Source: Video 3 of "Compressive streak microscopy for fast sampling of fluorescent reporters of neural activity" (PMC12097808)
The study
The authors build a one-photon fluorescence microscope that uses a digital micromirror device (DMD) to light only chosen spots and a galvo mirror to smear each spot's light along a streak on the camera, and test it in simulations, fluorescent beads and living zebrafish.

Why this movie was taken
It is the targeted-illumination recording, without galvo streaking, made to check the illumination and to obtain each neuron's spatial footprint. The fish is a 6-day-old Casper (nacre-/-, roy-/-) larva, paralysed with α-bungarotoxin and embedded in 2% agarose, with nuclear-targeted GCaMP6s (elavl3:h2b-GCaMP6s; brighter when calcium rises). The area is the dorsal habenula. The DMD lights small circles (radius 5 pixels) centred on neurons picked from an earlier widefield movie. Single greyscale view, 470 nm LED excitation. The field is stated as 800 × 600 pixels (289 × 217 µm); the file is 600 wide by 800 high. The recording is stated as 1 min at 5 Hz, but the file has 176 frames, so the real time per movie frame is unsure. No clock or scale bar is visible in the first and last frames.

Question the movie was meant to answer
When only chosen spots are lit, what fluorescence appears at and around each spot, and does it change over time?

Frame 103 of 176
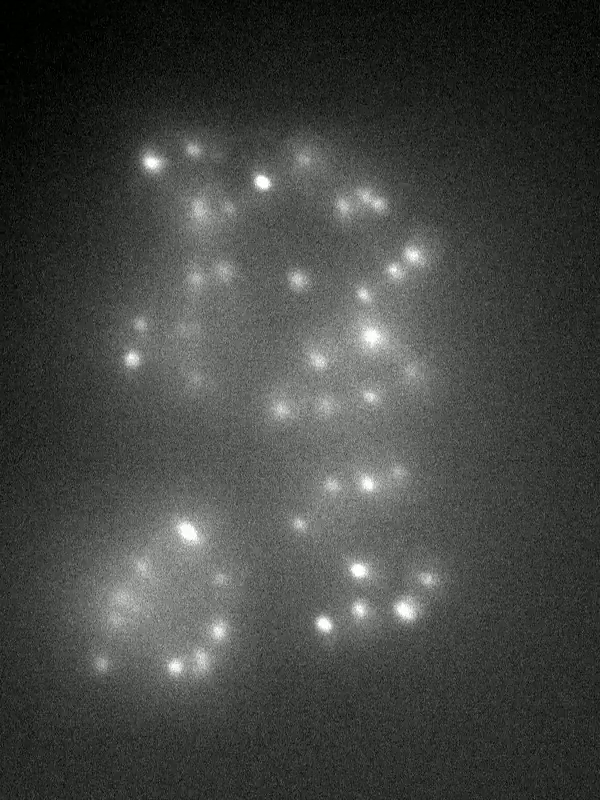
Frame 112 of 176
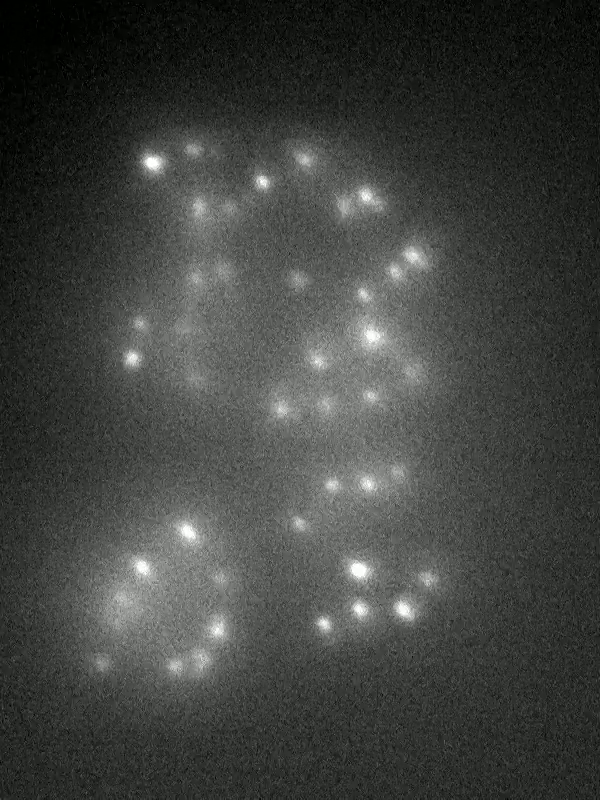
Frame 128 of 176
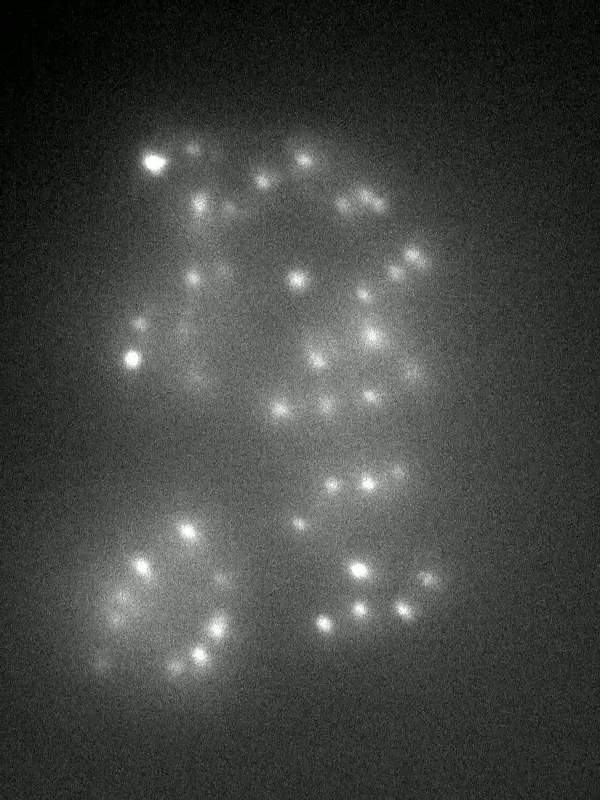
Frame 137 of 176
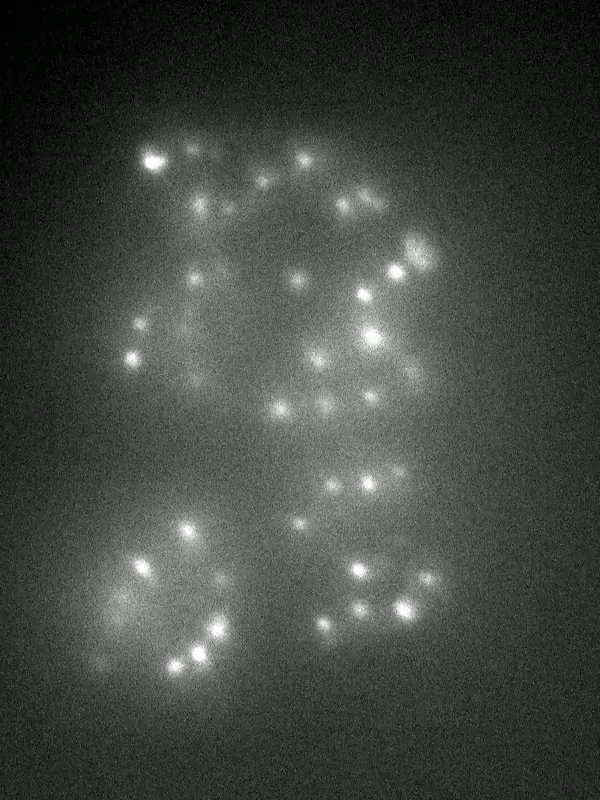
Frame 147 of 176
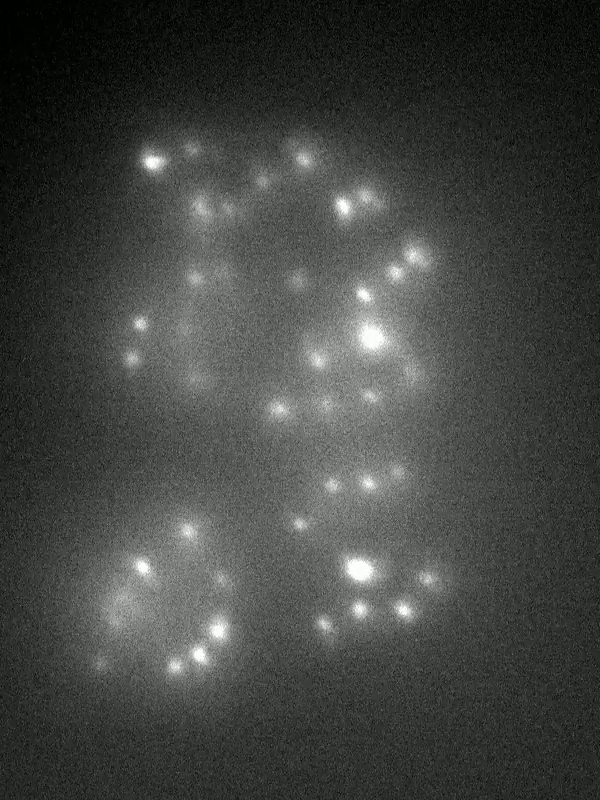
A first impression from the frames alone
Slow, lasting turnover of the active set in the middle of the recording, probably in both habenulae. The notes describe events lasting a few frames, but the sheets also suggest a slower change. The neuron between the far-end bright cell and the close pair is strongly bright in nearly every sampled frame to about 103, then declines (111, 121, 137) and does not recover. Its neighbour, barely visible to about frame 62, emerges gradually from about 81 to 86 and is distinct at 111 to 147. Over similar frames, the smaller cluster's neuron nearest the probable midline loses the dominance it held at 61 to 103, while its neighbour, dim at 36 to 101, returns at 106 to 112 and stays bright to 176. These changes outlast a single GCaMP6s transient and go in opposite directions in nearby cells, so uniform bleaching or lamp drift does not explain them. A slow change of network state or neuromodulation is a guess; unrelated slow drifts in a few cells could look the same.

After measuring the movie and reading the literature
Four habenula neurons switch; shared turnover not shown
Four habenula neurons in one fish larva do brighten or dim for many seconds midway through the recording, but across 39 measured spots such changes are not clearly more bunched in time than chance allows, although a shared switch in about a quarter of the cells or fewer could have been missed.

The untested part first: whether a shared input drives these changes cannot be settled from one clipped movie of one fish. What can be counted does not support it, but leaves room for a small group of cells.

The single-cell observation is right in 4 of 4 spots. The bright neuron falls from about 143 grey levels (frames 96-103) to 45 (137-147) and 28 at the end. Its faint neighbour rises from 31 to 81. In the small cluster the midline-side cell falls from 97 to 50, while its lateral partner returns from 29 to 90 at about frames 103-112 and stays high. A mostly unclipped halo follows the same courses; the image does not drift; opposite directions exclude uniform bleaching. The groups lie either side of a probable midline in the widefield movie.

These four are not unusual. Twenty of 39 usable spots change by over 1 SD across the same frames, against 16.7 in shifted traces (p=0.17). Main change points do not bunch: 11 of 39 in the densest 20 frames against about 11 by chance, 19 of 39 in the proposed window against 16-17. Turnover peaks near frame 42 and is low in the window.

Some results point the other way. A before/after split near frame 103 beats shifted traces (p=0.002). Shifted traces are a poor comparison for slow signals, but simulated independent cells matched to these data still reach the split in only 5% of runs, or 10-19% if a slow decline is added. Opposed neighbours are mildly in excess (9 against 4.6, p=0.054), and strong correlations are commoner than in shifted traces (16% against 6%). The change-point test would catch a large switch in half the cells, but in a quarter only 25-67% of the time and in a tenth hardly ever. Detrended tests proved blind and are not used.

The other movies give little support. The bright/faint opposition appears in 0 of 3. The small-cluster pair is negative in 2 of 3, at other times, and no pair beats shifted traces. The bright neuron is the authors' neuron 0, active again in their streak recording; the faint neighbour was removed for crosstalk.

Most likely, by inference, these are largely separate firing episodes seen through a slow indicator. Work in the same line reports weakly correlated, many-dimensional habenula activity (PMC9450562). Blue-light responses (PMC5670518) may add to the decline. Real in single cells, ordinary in kind, and not evidence of a network-state change.

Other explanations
1. Shared slow switch in a minority of cells (network state or neuromodulator), about 12%. For: borderline split at 103, 9 opposed neighbour pairs against 4.6 (p=0.054), excess strong correlations, poor power for a quarter of cells or fewer. Against: no change-point clustering (11 of 39 against 11.2), no turnover peak in the window, bright/faint opposition in 0 of 3 other movies. A switch in half the cells is excluded if as large as the injected one. No neuromodulator was measured.

2. Response or adaptation to the excitation light, about 8% as main cause. For: 25 of 39 cells end lower than they began; blue light evokes ON, OFF and inhibited habenula classes (PMC5670518); power is 65.4 mW/mm2. Against: 14 of 39 end higher, and the lateral cell turns back on near frame 105 with no known light change. Untestable without a light-off period.

3. Bleaching or lamp drift, about 3% for these cells, though a slow decline may add to the population split. For: 25 of 39 fall; spot (428,578) falls almost steadily. Against: 14 of 39 rise, global change 4%, lateral cell re-brightens; the authors saw no significant photobleaching.

4. Crosstalk or tissue at other depths, about 5% as explanation of the whole set, about 30% as a contributor to the faint neighbour. For: the authors removed that spot for crosstalk; blobs appear round it late; with an 11-pixel circle, axial width is about 40 µm in a fluorescent slide though about 6 µm on a bead (Fig. S1). Against: its centroid moves only 1-2 pixels and its rises are abrupt.

5. Motion or focus drift, under 1%: 0.1 pixel or less.

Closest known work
Nearest: PMC9450562 (opened), two-photon imaging of spontaneous habenula activity in the same elavl3:H2B-GCaMP6s line, 7-11 days, 10-15 min. Same: ongoing activity, mean covariance near zero with wide symmetric spread, many dimensions, loadings of both signs. Differs: inferred-spike autocorrelation time about 0.33 s; the passages read do not test lasting switches of individual cells. Left as new: only these cells and this timing, in one fish.

PMC5670518 (passages opened): blue light, imaging light included, evokes ON, OFF and inhibited cells, more in the left dorsal habenula. Same: nearby cells can change in opposite directions. Differs: locked to light steps, absent here.

Listing only, not opened: PMC11022313 (irradiance, habenula and raphe); PMC12284069 (habenular astrocyte calcium and behavioural transitions).

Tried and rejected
Clipping, drift, field-wide dimming and late blobs were checked.
Detrended clustering gave p=0.03 and 0.01 at first; with matched surrogates and wider end exclusion p=0.25-0.29. All detrended results are now withdrawn, because that test misses injected switches even in half the cells.
My first reading of the raw split (p=0.002) as a mere test fault was too strong: shifted traces are indeed a poor null, but simulations matched to the data leave it borderline.
Videos 2, 4 and 5 were read with a fixed 2-pixel offset.
Ten searches (nine of them listed) found no report of a spontaneous bilateral turnover. Not possible here: other fish, raw unclipped data, longer recording, light-off control.

